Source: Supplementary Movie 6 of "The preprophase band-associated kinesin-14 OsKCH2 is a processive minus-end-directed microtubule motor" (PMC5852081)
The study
The authors purify truncated, GFP-tagged versions of two related rice (Oryza sativa) kinesins, OsKCH1 and OsKCH2, from E. coli and test in vitro, by TIRF microscopy, how they behave on microtubules, both in groups and as single molecules. No cells are filmed here.

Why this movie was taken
It is a control with the OsKCH1 construct GFP-OsKCH1(292-744), the equivalent of the main OsKCH2 construct, in an ensemble microtubule gliding assay. Many motors are fixed to the coverslip through anti-His antibody, and taxol-stabilised microtubules are added with 1 mM ATP at room temperature. Only the TMR-labelled microtubules are shown (red); the motors are not seen. Each microtubule is polarity-marked: a dim body with a brightly labelled plus end. Single panel, 1 frame per 5 s for 5 min; the printed clock is min:sec. Scale bar 5 µm.

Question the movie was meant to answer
Do surface-bound OsKCH1 motors move microtubules, and if so, which end of the microtubule leads?

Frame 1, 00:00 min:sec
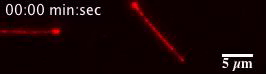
Microtubules are lying on a lawn of OsKCH1 motors, held flat enough along their length to stay in the thin TIRF layer, which suggests that the unseen motors are gripping them. Two are present. One lies whole in the field, about 12 µm long, with its bright plus-end cap at one end and a dim body running to the minus end. The other shows its plus end and roughly 9 µm of body, and its minus end is out of view. Taxol stabilises the lattice, so displacement of a whole filament should reflect motor force or drift rather than growth and shrinkage.

In this inverted geometry, each anchored motor binds, hydrolyses ATP, swings and lets go. Because the motor cannot travel, the microtubule slides opposite to the direction the motor would walk. Known kinesin-14s are mostly minus-end-directed, so their microtubules glide with the plus end leading; a plus-end-directed motor would make the minus end lead. The cap therefore reads out the motor's directionality. The two microtubules point different ways, a useful check, since flow would carry both the same way regardless of polarity. ATP is present, but a single frame cannot show whether OsKCH1 is moving them or merely tethering them.

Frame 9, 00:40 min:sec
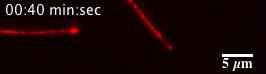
OsKCH1 motors are driving both microtubules plus end first, so they push as minus-end-directed motors. The first filament's bright cap advances about 3 µm in 40 s, roughly 75 nm/s, with its dim body following from outside the field. The second slides along its own axis: its cap leads out of the field by about 15 s, while its minus end trails by a similar 3 µm along the path the body occupied. Its shorter visible length therefore reflects exit from view, not depolymerisation.

The filaments travel in clearly different directions, each toward its own plus end, at nearly equal speeds. That argues against flow or stage drift. Motion is sustained, without reversals or long pauses, as expected if many anchored motors share each filament and some always hold on while others release and rebind. The matching speeds probably reflect the motors' shared ATPase cycle, although two filaments are a small sample.

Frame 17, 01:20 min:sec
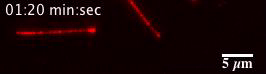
OsKCH1 motors keep both microtubules gliding plus end first, and the first filament now shows this along its whole length. Its minus end has come into view behind the cap, and from about 00:55 the filament stays close to 13 µm long while both ends move forward together. The motors are therefore carrying an intact, taxol-stabilised lattice; growth at the plus end would have lengthened it. The trailing stretch is slightly brighter than the middle, but the cap is still clearly brightest, so the polarity reading holds.

The cap advances steadily by about 2.9 µm in 40 s, near 70 nm/s, and the second filament's minus end retreats along its existing track by a similar distance. This unchanged speed suggests that the anchored motors are still active, with ATP probably not limiting, and that enough of them hold each filament to prevent detachment or swivelling.

A bright spot also appears at the field edge, perhaps another microtubule arriving, but its polarity cannot yet be read.

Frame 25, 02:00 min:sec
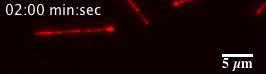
OsKCH1 motors now carry a third microtubule into view, which confirms that the earlier bright spot at the field edge was an arriving filament. Its brightly labelled tip leads and moves about 3 µm in 40 s, with a dimmer body trailing behind, so the tip is most likely its plus-end cap. It glides almost opposite to the first filament. Flow or stage drift cannot produce that, whereas motors that read each lattice's polarity can.

The first microtubule advances cap first by another 3 µm (about 74 nm/s) at a constant 13 µm length, and the second one's minus end withdraws along its track at about 74 nm/s. Similar speeds across filaments suggest a speed set by the motors' cycle rather than by filament length, though two of the lengths are not fully visible.

A fourth microtubule enters from about 01:40, moving into the field along its axis. Its visible stretch is only about as bright as the dim bodies of the others, far below their caps, so no plus-end cap can be picked out and its polarity remains unread.

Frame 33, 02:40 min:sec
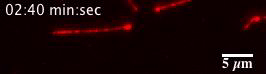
OsKCH1 motors now glide a whole short microtubule at about the speed of the long ones. The fourth filament clears the field edge and shows both ends, making it only about 2 µm long, yet it covers roughly 3 µm in 40 s (about 75 nm/s). The 13 µm first filament moves at about 71 nm/s, the second near 65 and the third near 77. Speed therefore seems nearly independent of length, and so of how many motors share a filament, as expected if the motor cycle sets the pace and drag is negligible. The short filament is similarly bright at both ends, so its polarity remains unread.

A fifth microtubule enters from about 02:20, its bright tip leading at about 75 nm/s with a dimmer stretch behind, consistent with plus-end-first motion. By 02:40 its tip meets the short filament's trailing end without visibly stalling. They were separate at 02:25, so this is a meeting or crossing rather than one bent microtubule.

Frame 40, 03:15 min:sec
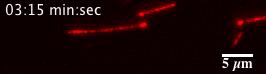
OsKCH1 motors are now driving two microtubules past each other in nearly opposite directions on the same patch of surface, each cap first. The first and third filaments' caps come almost level, about 1.7 µm apart, with neither slowed nor deflected. Each advances about 2.6 to 2.7 µm in 35 s (73 to 78 nm/s), so flow cannot be the cause. The third filament's minus end has entered view by about 03:05. It trails a filament about 5.7 µm long, supporting its plus-end-first reading. The second filament's minus end has withdrawn past the field edge.

The fifth filament's bright tip keeps its course at about 77 nm/s while the short filament pulls clear, leaving a gap by 03:05. They are therefore independent filaments meeting in passing, not a crosslinked pair. The short one now heads more steeply away and covers slightly more ground, perhaps 90 nm/s, but its ends are hard to place. Probably its leading tip is easily redirected by the next motors it binds; its polarity remains unread.

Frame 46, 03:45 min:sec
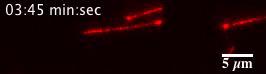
OsKCH1 motors have carried the first and third microtubules from cap to cap into side-by-side, nearly antiparallel gliding, each still led by its bright plus end. The caps have passed, leaving about 5 µm of overlap, yet the filaments hold their courses 1.5 to 2 µm apart and neither bends toward the other. Each is therefore driven separately from the glass. Some kinesin-14s can crosslink and slide antiparallel microtubules, but this gap is too wide for such contact, so that ability is not tested here.

Both ends of the first filament advance about 2.5 µm in 30 s (roughly 84 nm/s), the third covers about 2.2 µm (71 to 76 nm/s), and the fifth's tip moves at about 80 nm/s. Lengths stay near 13 and 5.6 µm, so this remains translocation of stable lattices without slowing.

The short filament's trailing end keeps moving at roughly 90 nm/s; its apparent shortening is probably its leading part passing behind the scale bar, not depolymerisation.

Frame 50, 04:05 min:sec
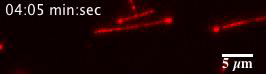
OsKCH1 motors keep the long microtubules gliding cap first without slowing, even where filaments crowd together. The third filament now lies entirely alongside the first, 1 to 2 µm away, and they still pass in nearly opposite directions. Over 20 s their caps advance about 1.7 and 1.5 µm, and the fifth's tip 1.6 µm, or 75 to 85 nm/s. The first filament is if anything quicker than before 03:15, about 82 against 73 nm/s. Lengths hold, so the motors show no sign of running down after four minutes.

A new microtubule enters from about 03:55, at a steep angle to the third, and by 04:05 its leading spot is just over 1 µm short of that filament's body. The third has not slowed or bent. The newcomer's labelling is spotty, so its polarity is unread. Another bright spot appears at the opposite field edge at 04:05, probably one more arrival.

The short filament slips behind the scale bar, and a signal beside the label by 04:05 lies where its glide would take it. That favours hiding over depolymerisation, though the overlay prevents proof.

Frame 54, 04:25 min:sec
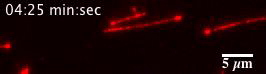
OsKCH1 motors bring in another microtubule that reads clearly as plus end first. The spot seen at the field edge at 04:05 is now a bright cap about 1.2 µm inside, with a dimmer body behind it, moving at roughly 60 nm/s. A second bright end enters nearby from about 04:15, but too little has emerged to read its polarity.

The established filaments keep moving after more than four minutes: the first and fifth caps advance about 1.5 µm in 20 s (72 to 80 nm/s), and the third moves near 60, within its earlier variation.

The spotty newcomer's front has reached the third filament, and its trailing end is now in view. It approaches at roughly 100 nm/s, then halts: from 04:20 to 04:25 its trailing spot barely moves and its front adds its brightness to the third filament's body. The third filament probably obstructs its front or occupies nearby motors, and so little lattice lies behind the contact that few motors can push. No part of it emerges beyond, so crossing is unproven. The third filament keeps gliding without an obvious bend, so this contact does not stop its motors.

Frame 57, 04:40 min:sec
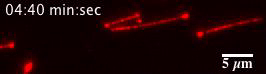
OsKCH1 motors now pull the spotty newcomer past the third microtubule, resolving the contact left open at 04:25. Its trailing spot stays put until 04:30, then shifts onto the third filament's minus-end region as a spot emerges on the far side by 04:35. The halt was therefore brief, about 10 s, and probably ended as motors beyond the obstacle gripped the newcomer's front. The third filament, still gliding away at about 75 nm/s, probably helped by clearing the path. The newcomer's polarity remains unread.

The first and fifth caps advance at roughly 81 and 83 nm/s. The fifth's minus end enters view by 04:35, revealing a filament about 10.5 µm long that follows its cap.

The two recent arrivals at the opposite edge differ. The steeply angled one advances at about 70 to 75 nm/s judged by its front, like the established filaments, whereas its neighbour slows from about 60 to 40 nm/s. Speed is thus less uniform than earlier notes implied; the neighbour may cross a patch with fewer active motors or with inactive ones that drag, but nothing here reports motor density. The spot below the scale label fades at the field edge by 04:35, consistent with the short filament leaving.

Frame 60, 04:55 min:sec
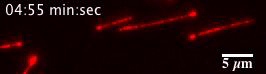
OsKCH1 motors now carry both recent arrivals at about 80 to 85 nm/s, so the one that had dropped to 40 was only held back temporarily. The steeply angled one keeps roughly its earlier pace. Recruitment of more motors would not by itself explain the recovery: for the kinesin-14 Ncd, denser motors make microtubules glide more slowly [PMC7244531]. Release from a local drag, such as an inactive motor, is one possibility. The steeply angled arrival now shows a thinner, dimmer stretch behind its very bright front, consistent with plus-end-first gliding.

The first, third and fifth caps advance about 1.3 µm in 15 s (84 to 87 nm/s), showing no sign of motor rundown near the end of the recording.

The spotty newcomer clears the third filament's minus end, and its front reaches the first filament's body by 04:50 at roughly 80 nm/s. By 04:55 its spots are gone, with none emerging beyond, and the first filament is no brighter than before the contact. Its light has therefore left the area rather than merged with the first filament. Only about 1 µm of it was visible, so few motors may have held it, and detachment out of the TIRF layer is the likeliest explanation. The first filament continues undeflected.

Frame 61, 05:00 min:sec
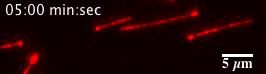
OsKCH1 motors are still gliding microtubules plus end first as the recording ends. The first, third and fifth caps each advance about 0.25 to 0.3 µm in 5 s, the third and fifth nearly opposite to the first, and their dim bodies follow without obvious change in length. The steeply angled arrival also moves about 0.3 µm behind its bright front, while its neighbour advances less. These steps are only about two pixels, so the lower apparent speeds do not establish slowing. The spotty newcomer has not reappeared and the first filament has not brightened, which fits detachment. A faint glow strengthens at the field edge ahead of the first filament's cap, possibly another microtubule about to enter.

Over five minutes, the anchored motors moved every filament whose polarity could be read with its plus end leading, in several directions. OsKCH1(292-744) is therefore an active, minus-end-directed motor in ensembles, typically producing 70 to 85 nm/s. Because many motors can hold each filament, this sustained gliding does not show whether a single OsKCH1 motor can walk processively.

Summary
OsKCH1 motors held on glass bind microtubules, use ATP to swing and release, and so slide the filaments over themselves. Many motors probably share each filament, so some hold while others rebind. At 00:00 two microtubules lie on the lawn, and by 00:40 both glide with the bright plus-end cap leading. The first filament, about 13 µm long, keeps its length while its cap travels about 22 µm by 05:00, averaging near 75 nm/s. This is transport of a stable lattice, not growth. A third microtubule enters by 02:00, a short one clears the edge by 02:40, and a fifth enters from about 02:20. The first and third pass nearly antiparallel at 03:15 to 03:45 without disturbing each other. A small spotty filament is halted for about 10 s at the third (04:20 to 04:30), clears it by 04:50 and is lost by 04:55, probably by detaching. Of two late arrivals, one drops briefly to about 40 nm/s and recovers; the other holds near 80. Most filaments keep 70 to 85 nm/s with no rundown by 05:00; the first even rises from about 72 to 82.

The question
Yes: surface-bound OsKCH1 motors move microtubules, and the plus end leads. Because the motors are fixed, this means they push as minus-end-directed motors. The movie answers clearly. The first filament shows it best, cap in front and the whole dim body behind (02:00, 03:45, 05:00). The third (03:45 to 04:25) and the fifth (complete at 05:00) move cap first almost opposite to it, which rules out flow or drift. The second leaves cap first by 00:40. The short filament and the spotty newcomer could not be read. The sample is small, no ATP-free control is shown, and ensemble gliding does not test single-motor processivity.

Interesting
First, some paths curve. The first filament veers left of its heading by about 13° over five minutes, and the fifth by 6 to 8°; the short one also seems to steepen leftward. The third barely turns (about 2°), and the second bends slightly the other way. Ncd, another kinesin-14, rotates gliding microtubules about their axis [PMC7244531], so OsKCH1 might also push sideways, but a leading tip that bends at random before the next motor catches it would curve paths too; low confidence. Test: measure path curvature for hundreds of filaments, and rotation using off-axis quantum dots.

Second, short filaments glide at least as fast as long ones: about 75 to 90 nm/s for the roughly 2 µm one, and perhaps 100 for the spotty one before contact, against 75 for the 13 µm one. The motor cycle probably sets the pace, and crowded motors may even hinder each other, as denser Ncd slows gliding [PMC7244531]; low to moderate confidence, with only two short filaments. Test: plot speed against length at several motor densities and ATP levels.

Third, a filament with only about 1 µm visible stalls at a crossing, then vanishes on reaching the first, which gains no brightness, so it probably left the surface. Short filaments may have too few motors to survive obstacles, pointing to weak individual grip; low to moderate confidence from one event. Test: use two microtubule colours and score crossings and detachment by length and motor density.

